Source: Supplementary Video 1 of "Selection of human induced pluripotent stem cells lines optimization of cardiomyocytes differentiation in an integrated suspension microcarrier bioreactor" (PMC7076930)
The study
The authors grow human induced pluripotent stem cells on Cytodex 1 microcarrier beads in a stirred tank bioreactor and direct them towards cardiomyocytes in the same vessel, using the Wnt modulators CHIR99021 and then IWR-1. Cells and beads together form cell/microcarrier aggregates.

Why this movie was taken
It is one of four videos of cultures from successive stages of the 22-day process. This one shows the FR202 line (made from lung fibroblasts) on Geltrex-coated Cytodex 1 on day 11 of the process, that is, after 5 days of expansion and about 6 days into differentiation, before the lactate purification step. Single panel, greyscale transmitted light, no fluorescent marker. The exact imaging mode, frame interval and scale are not given; there is no clock or scale bar, and no structure is labelled in the frames.

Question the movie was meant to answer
At this stage of differentiation, do the aggregates show any activity of their own, and if so, which ones and in what pattern over time?

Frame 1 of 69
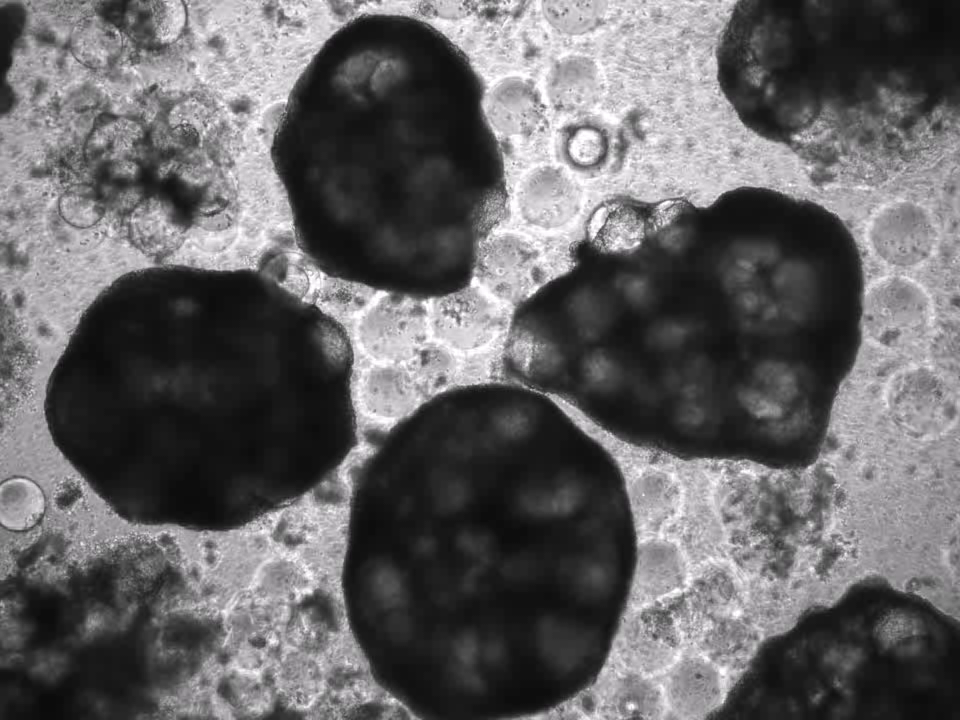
These human pluripotent cells have built multicellular tissues around Cytodex 1 beads and are about six days into being steered towards heart muscle. In such protocols, CHIR99021 inhibits GSK3 and raises Wnt signalling, pushing cells into mesoderm; IWR-1 then stabilises axin and lowers Wnt, favouring cardiac progenitors. As these mature, they assemble sarcomeres and calcium-handling machinery, and pacemaking cells can fire spontaneously. Gap junctions spread each action potential, so a well-coupled aggregate can contract as one unit, while separate aggregates would normally keep their own rhythms. In many protocols beating starts around day 7, but a stirred CHIR99021/IWR-1 culture has contracted from day 5 (PMC11251028), so day 6 is early but plausible, and the movie tests whether any aggregate already contracts.

The cells have packed into several large, compact aggregates, four of them central and others cut off by the field edge, thick enough to block most of the transmitted light. Paler rounded patches inside are probably embedded beads, where less tissue lies in the light path; a few beads bulge from the surfaces. The mostly smooth outlines suggest cohesive tissue. Around them lie beads with few or no cells and looser, granular clumps of cells and beads, so colonisation or survival was uneven; whether the clumps are living tissue or debris cannot be told from one frame. One still frame cannot reveal contraction either; these outlines and embedded beads are the reference for detecting it.

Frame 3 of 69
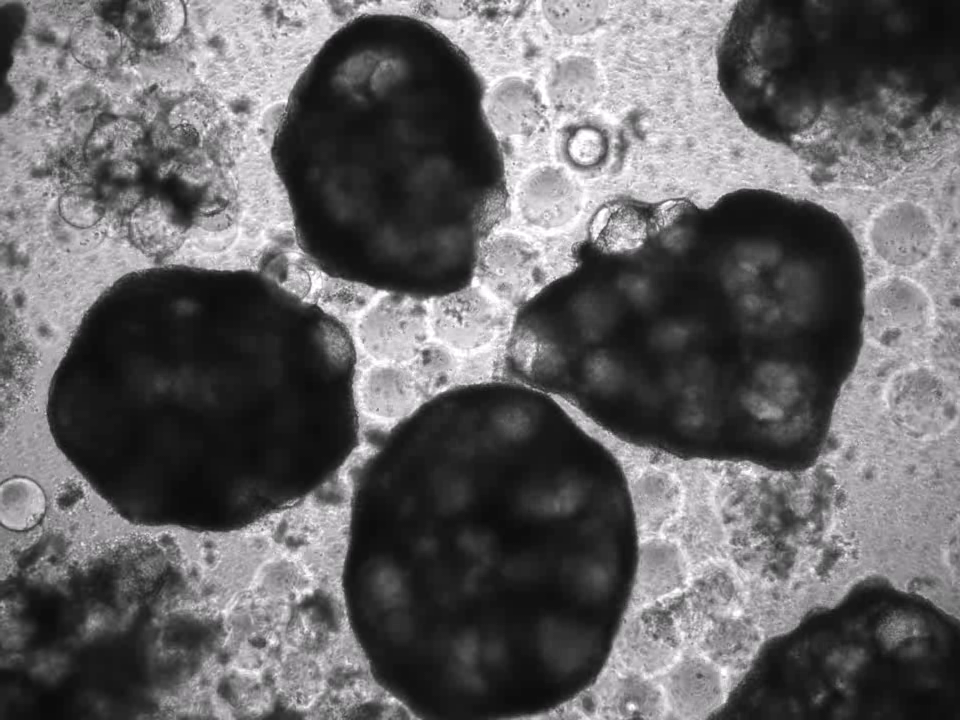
Several aggregates have begun to move on their own relative to their surroundings, which is what early heart-like contraction could produce, though it isn't yet proof of a beat. The tapered aggregate shifts away from its tip, mostly in the second half of the interval: its narrow end draws in while its blunt margin moves out. The rounded one opposite starts moving in the last step, its outer margin drawing in while the margin facing its neighbours bulges out. The lower aggregate and the cut-off one nearest it also shift, both toward the tapered tissue's blunt side. The upper aggregate is almost still, and so are loose beads lying clear of the tissues, so the stage or camera did not drift.

Each displacement is only around 1% of an aggregate's width, embedded beads travel with the tissue, and projected area hardly changes. That looks more like a whole-body shift than clear shortening. Contraction starting in one region could push or tilt the rest before the tissue as a whole shortens. A push from a touching neighbour or residual fluid sway could also explain it. A return to the starting position, repeated at regular intervals, would favour beating.

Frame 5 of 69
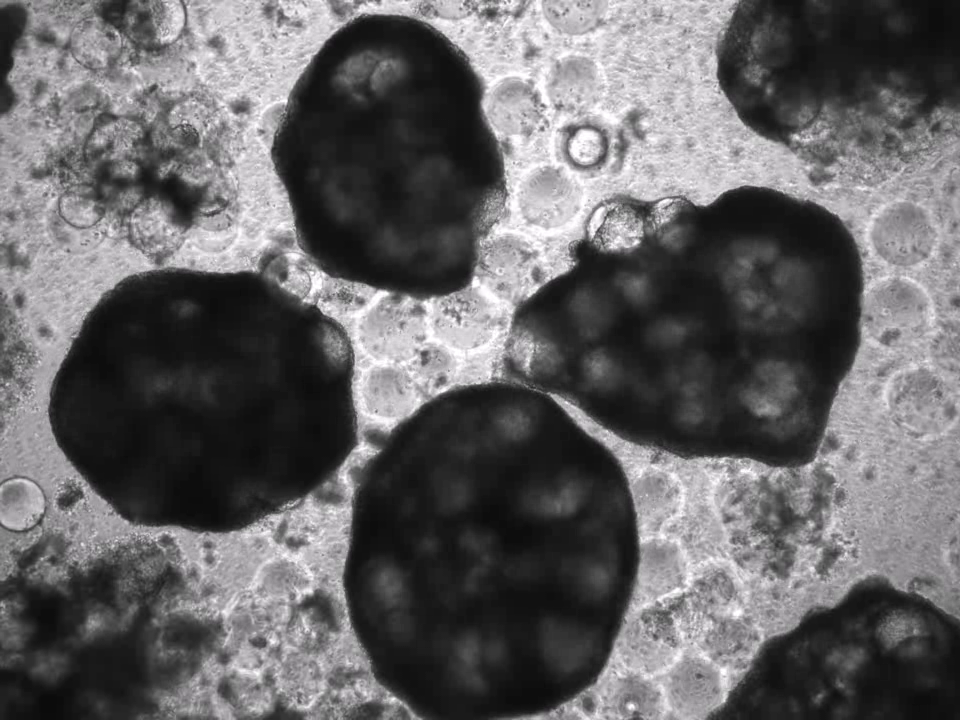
The rounded and tapered aggregates now visibly shrink as they move, which fits tissues generating their own force better than a current carrying everything one way. The tapered aggregate reverses and shifts toward its narrow tip and toward the upper aggregate, faster in the second half of the interval, and its embedded and surface beads travel with it. Its blunt margin follows less far than its beads, and its projected area falls by about half a percent. In the rounded aggregate, the outer margin draws in further and the upper margin now follows, while the bead embedded on the side facing its neighbours comes back inward, so the tissue narrows from both sides and loses about 1% of its area.

If cardiomyocytes are driving this, calcium-triggered sarcomere shortening is probably squeezing each stiff, bead-filled mass while its contacts make it rock. Contraction that begins in one region and then spreads would explain why each tissue was first displaced and only then shrank. The upper aggregate and isolated loose beads stay still, and the lower aggregate, touching the tapered tip, shifts about 1 part in 250 of its width without clearly shrinking, perhaps passively. Neither a full contraction-relaxation cycle nor a shared rhythm is established yet.

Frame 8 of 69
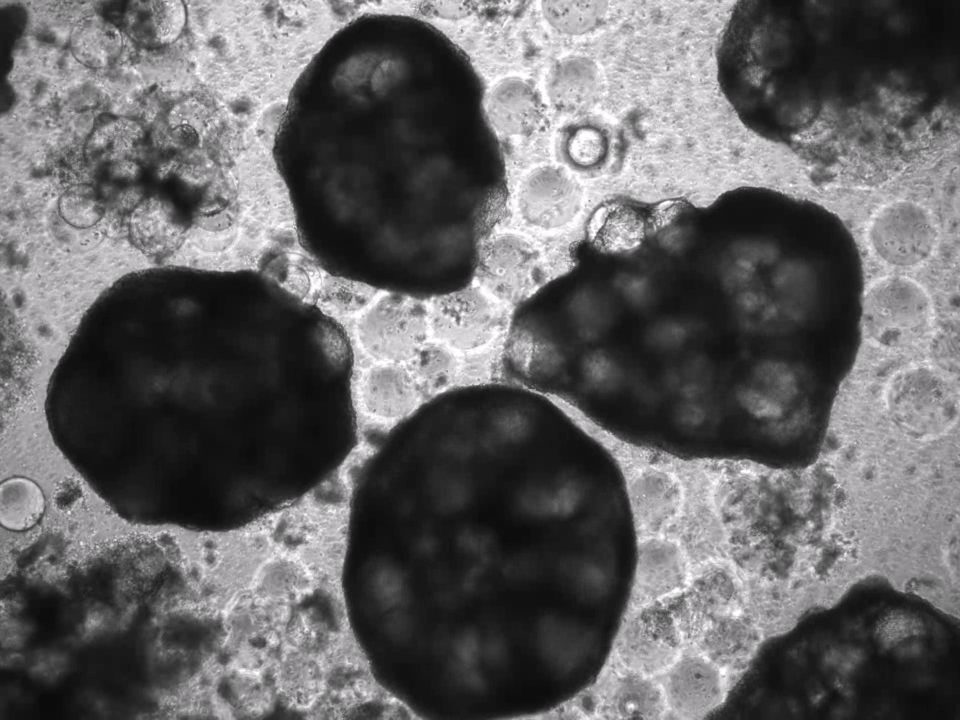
The rounded aggregate relaxes from its pull while the upper and lower aggregates contract for the first time. The rounded tissue's outer and upper margins move back out over about three frames and its lost area is nearly all regained, so the tissue widens instead of only sliding. That strengthens the case for local shortening and recovery. If cardiomyocytes are responsible, SERCA pumps and sodium-calcium exchange are probably clearing cytosolic calcium, letting cross-bridges release and the elastic tissue and matrix recoil. The tapered aggregate also turns back from its shift toward the tip and regains its area.

The upper aggregate, still until now, draws in the margin facing the rounded tissue by about 1% of its width, while its opposite margin moves out by less, so it shifts toward the tapered tissue and loses about half a percent of its area. The rounded tissue is expanding toward it at that moment, so a push is not excluded. The lower aggregate contracts more plainly: the margin away from the tapered tissue pulls in first, then the top and the side nearest the tapered tissue, and its area falls by about 0.7%. That sweep suggests excitation or contraction spreading through the tissue. Isolated loose beads stay put, arguing against bulk drift. One cycle suggests a beat but not yet a rhythm.

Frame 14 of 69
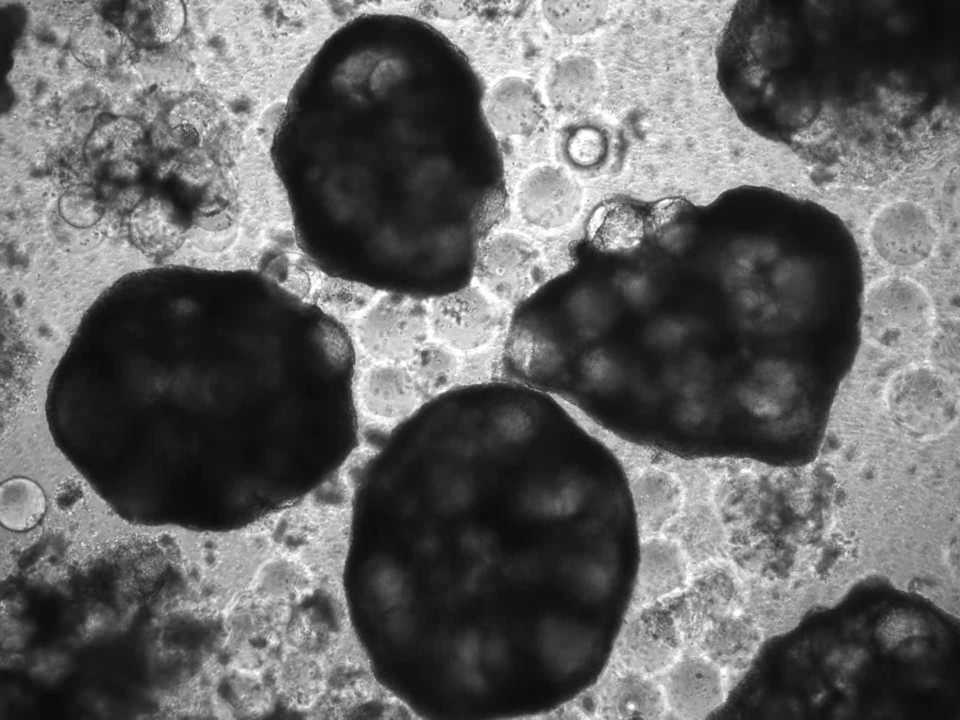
The tapered aggregate makes a second excursion, turning the single reversal seen earlier into the first hint of a repeating cycle. It keeps settling back, with a quick final slip away from its tip near frame 11, then moves toward the tip and the side carrying its surface beads, roughly retracing its earlier displacement. Its area falls by about 0.6% as it does so, so it contracts while it rocks.

The upper and lower aggregates relax from their first pulls: the upper one stays drawn in until about frame 10, then its margin moves back out away from the tapered tissue, while the lower one widens steadily and moves toward it. Each regains its lost area among nearly stationary beads, which argues against drift and suits calcium clearance and elastic recoil. The loose clump beside the upper aggregate twitches slightly between about frames 9 and 13 while the upper tissue is drawn in and begins to recover; this may be a pull of its own or a tug from its neighbour. If pacemaking cardiomyocytes are responsible in the tapered tissue, they are probably firing again after membrane and calcium recovery. The rounded aggregate stays relaxed until the last step, when its inner side starts to bulge toward its neighbours. The group clearly does not share one synchronous beat, though a regular rhythm in any aggregate remains unproven.

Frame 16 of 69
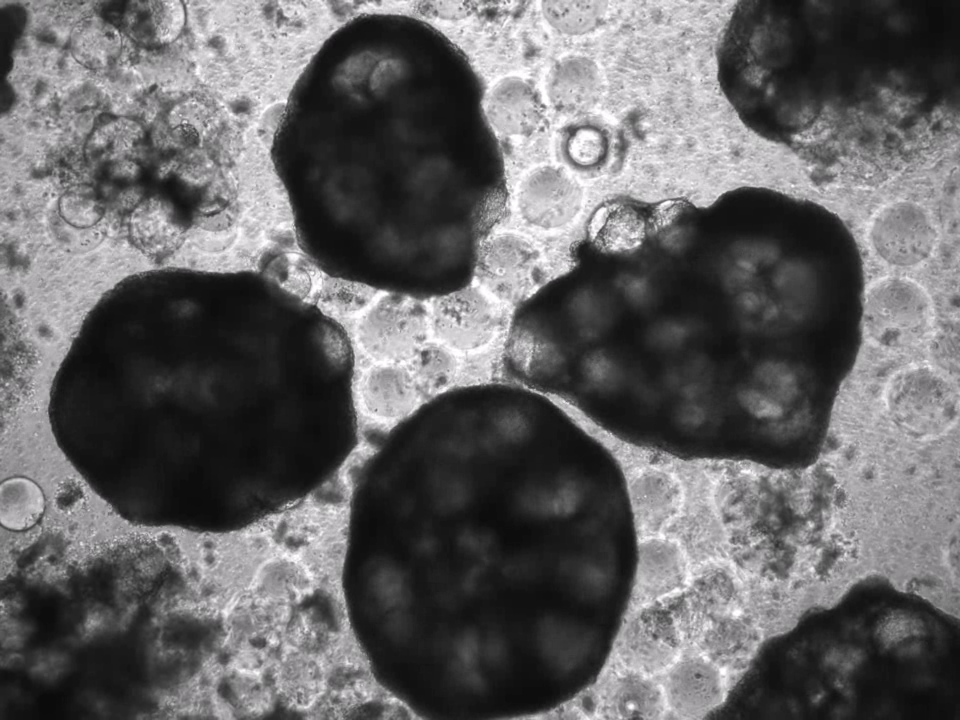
The rounded aggregate shortens again, so its earlier pull and recovery now look like part of a repeating contraction. Its outer margin draws inward by much the same amount as before, mostly in the first half of the interval, then holds there, and its area falls by about 1%. The bead embedded on the side facing its neighbours moves much less, so the tissue narrows instead of sliding, which weakens the case for fluid sway. The quick pull and slower earlier return would suit fast calcium release onto sarcomeres followed by slower calcium removal, though calcium isn't measured here.

The lower aggregate also contracts a second time, about 8 frames after its first pull: the margin facing the tapered tissue draws in, its embedded beads move with it, and its area falls by about half a percent. The tapered tissue meanwhile slips back, away from the side carrying its surface beads, and widens. So the lower tissue shrinks while the neighbour it touches expands, and is not simply copying it. In the first cycle the rounded and tapered tissues pulled together; now one pulls while the other recovers. This suggests separate pacemaking cells with different rhythms. The upper aggregate is between beats. Two pulls show recurrence, not yet a steady rate.

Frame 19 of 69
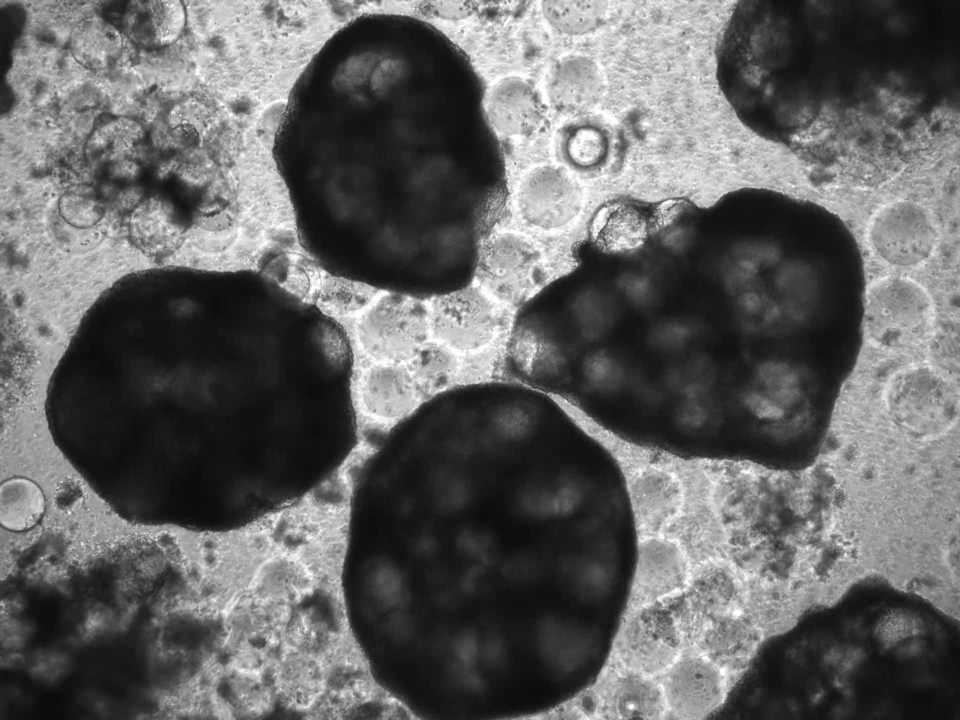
The rounded aggregate now completes a second contraction-relaxation cycle. Its outer and upper margins move gradually back outward and it regains most of its lost area. The recovery resembles the first in place, direction and pace, which makes a tilt or fluid sway less likely and spontaneous beating the best explanation. The two pulls seen so far came about 11 frames apart, a single spacing that cannot establish a regular rate. Underneath, calcium is probably being cleared from the cytosol, letting cross-bridges detach while stretched matrix and neighbouring cells restore the shape.

The upper aggregate contracts a second time, about 12 frames after its first. The margin facing the rounded tissue draws in, mostly in one step near frame 18, the opposite margin moves out a little, and its area starts to fall, as in the first pull. The rounded tissue is again expanding nearby, so a push could contribute, but the upper tissue gets smaller instead of only being displaced. The lower aggregate relaxes from its second pull and widens again. The tapered one slips away from its tip, fastest near frame 18, then begins to shrink in the last step: the tip end draws in first, as it did at the start of the movie, so each beat in this tissue probably starts toward the tip.

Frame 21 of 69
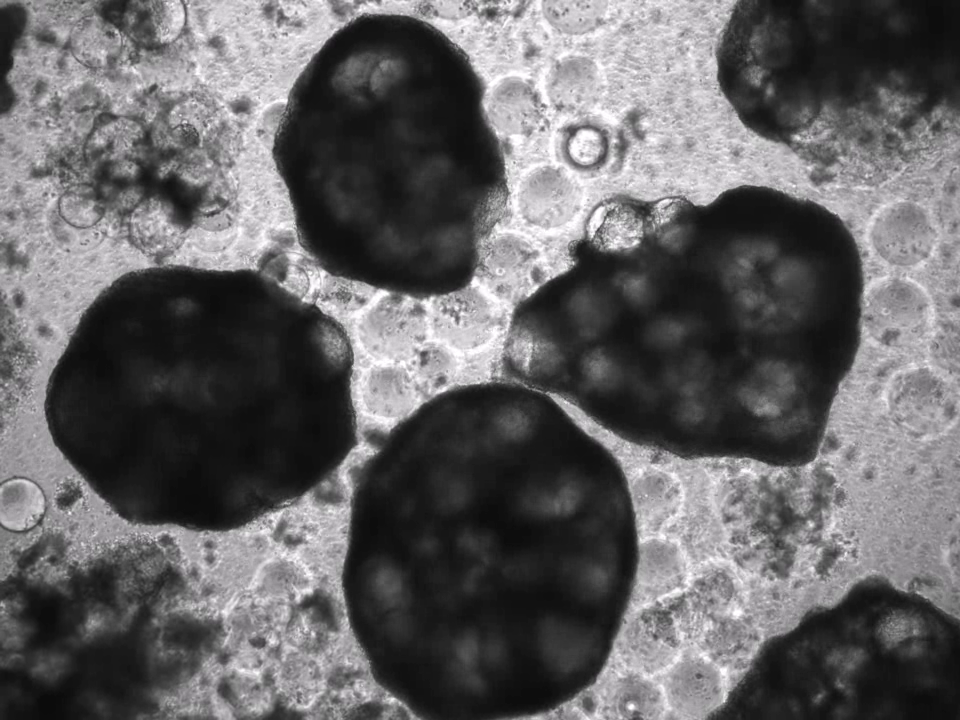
The tapered aggregate makes a third active excursion, again toward its tip and the side carrying its surface beads, retracing the directions of its earlier moves. It undoes the slow return seen since its last displacement within about two frames, so a rapid pull followed by a slower recovery now looks like its repeating pattern, about 7 to 8 frames long. Its embedded beads move about twice as far as its blunt margin and its area falls by about 0.4%, so the tissue deforms and shrinks as well as shifting. That makes contraction more likely than passive rocking.

The upper aggregate reaches its most drawn-in state and holds there, while the rounded one finishes relaxing to its full width. The upper tissue therefore stays contracted after its neighbour has stopped expanding, which a passing push would not easily do. The lower aggregate finishes widening from its second pull. Three tissues are thus in three different states within the same two frames, as expected if each holds its own pacemaking cells without electrical coupling. The tapered tissue's lead over the rounded one seems to be growing, which favours different rates over a fixed offset.

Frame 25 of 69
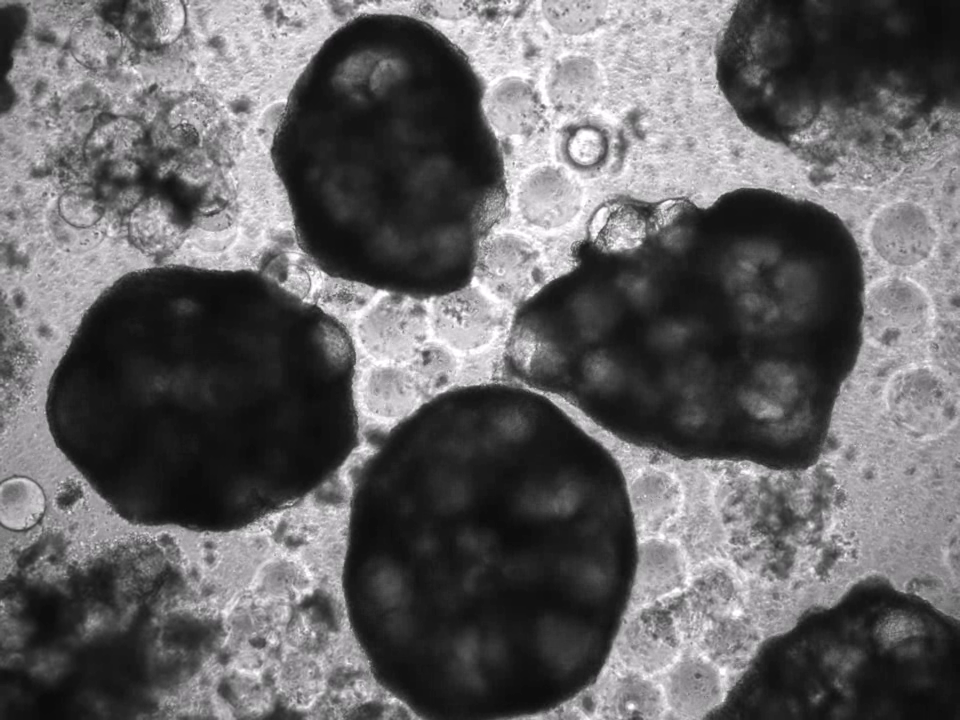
Three tissues are at different points of their cycles: the tapered one relaxes, the upper one relaxes, and the lower one contracts for a third time. The tapered aggregate slips gradually over about four frames, away from the side carrying its surface beads and from its tip, undoing nearly all of a displacement that took about two frames to build, and it regains its area. The fast-out, slow-back asymmetry fits muscle: sarcomeres would shorten as calcium is released, then lengthen more slowly as calcium is cleared and the tissue recoils, although calcium isn't measured.

The upper aggregate's drawn-in margin moves back out and its area recovers, completing a second cycle like that ending near frame 13. The lower aggregate moves toward the tapered tissue until about frame 22, its far margin drawing in, then the side nearest the tapered tissue pulls in sharply between frames 24 and 25. Its pulls now come 8 to 9 frames apart and fall progressively later than those of the tapered tissue it touches, so it appears to keep its own rate. The loose clump beside the upper aggregate twitches again near frame 25, though the upper tissue is at rest this time, so it probably contains contractile cells of its own. The rounded aggregate's outer margin edges inward in the last step, but its inner side shifts the same way, so a third pull isn't established.

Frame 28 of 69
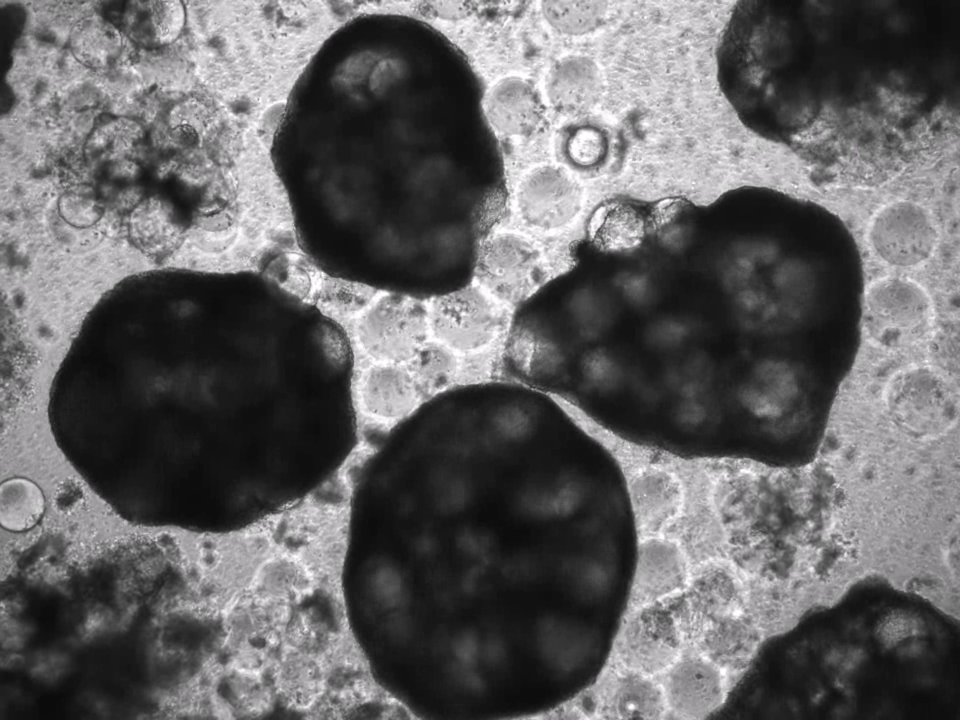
The rounded aggregate contracts a third time, settling the doubtful edging of the last interval. Its outer margin and the margin toward the upper aggregate draw in within about two frame steps, while the side facing its neighbours retreats the other way, so the tissue narrows instead of sliding and loses about 1% of its area. Its three pulls come roughly 11 frames apart, the first sign of a steady rate.

The tapered aggregate starts a fourth excursion at nearly the same time, moving toward its surface beads with its blunt lower corner following, and shrinks by about 0.6%. It has now moved four times to the rounded tissue's three, with recent moves 7 to 8 frames apart. Their synchrony here therefore looks like two different rhythms briefly coinciding, which favours separate pacemaking cells over one rhythm with a fixed offset. In such cells, hyperpolarisation-activated current and calcium cycling probably set each rate.

The lower aggregate widens again from its third pull. It relaxes while the tapered tissue touching it contracts, so it is not simply being dragged. The upper aggregate stays still, and the loose clump beside it lets go of its second twitch by the end.

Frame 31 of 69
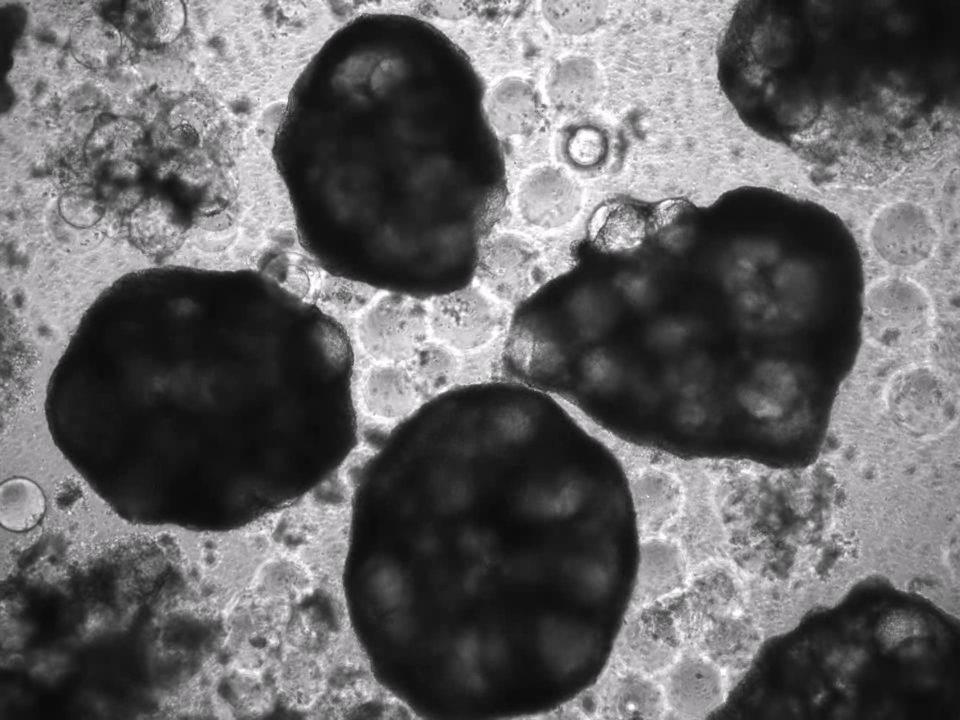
The upper aggregate contracts a third time just as the rounded one relaxes from its third pull. The margin of the upper tissue facing the rounded one draws in from about frame 30, its opposite margin moves out, and its area starts to fall. Its pulls have now begun near frames 6, 18 and 30, about 12 frames apart. The beads between the two tissues could transmit a push, but the upper tissue's delay behind the rounded one has grown from about 3 to about 5 frames, and it starts when the rounded tissue's expansion is nearly over. That favours a beat of its own at a slightly slower rate.

The rounded aggregate's outer and upper margins ease outward over three frames while the bead on its inner side moves less, so the tissue widens again. The pull took about two steps and the recovery is more spread out, as in earlier beats; calcium removal and elastic recoil probably set that slower phase.

The tapered aggregate has regained most of its lost area and slipped back about a third of the way from its fourth excursion. The lower aggregate shifts toward the tapered one as its far margin draws in, the move that preceded each of its earlier pulls, so a fourth seems to be starting.

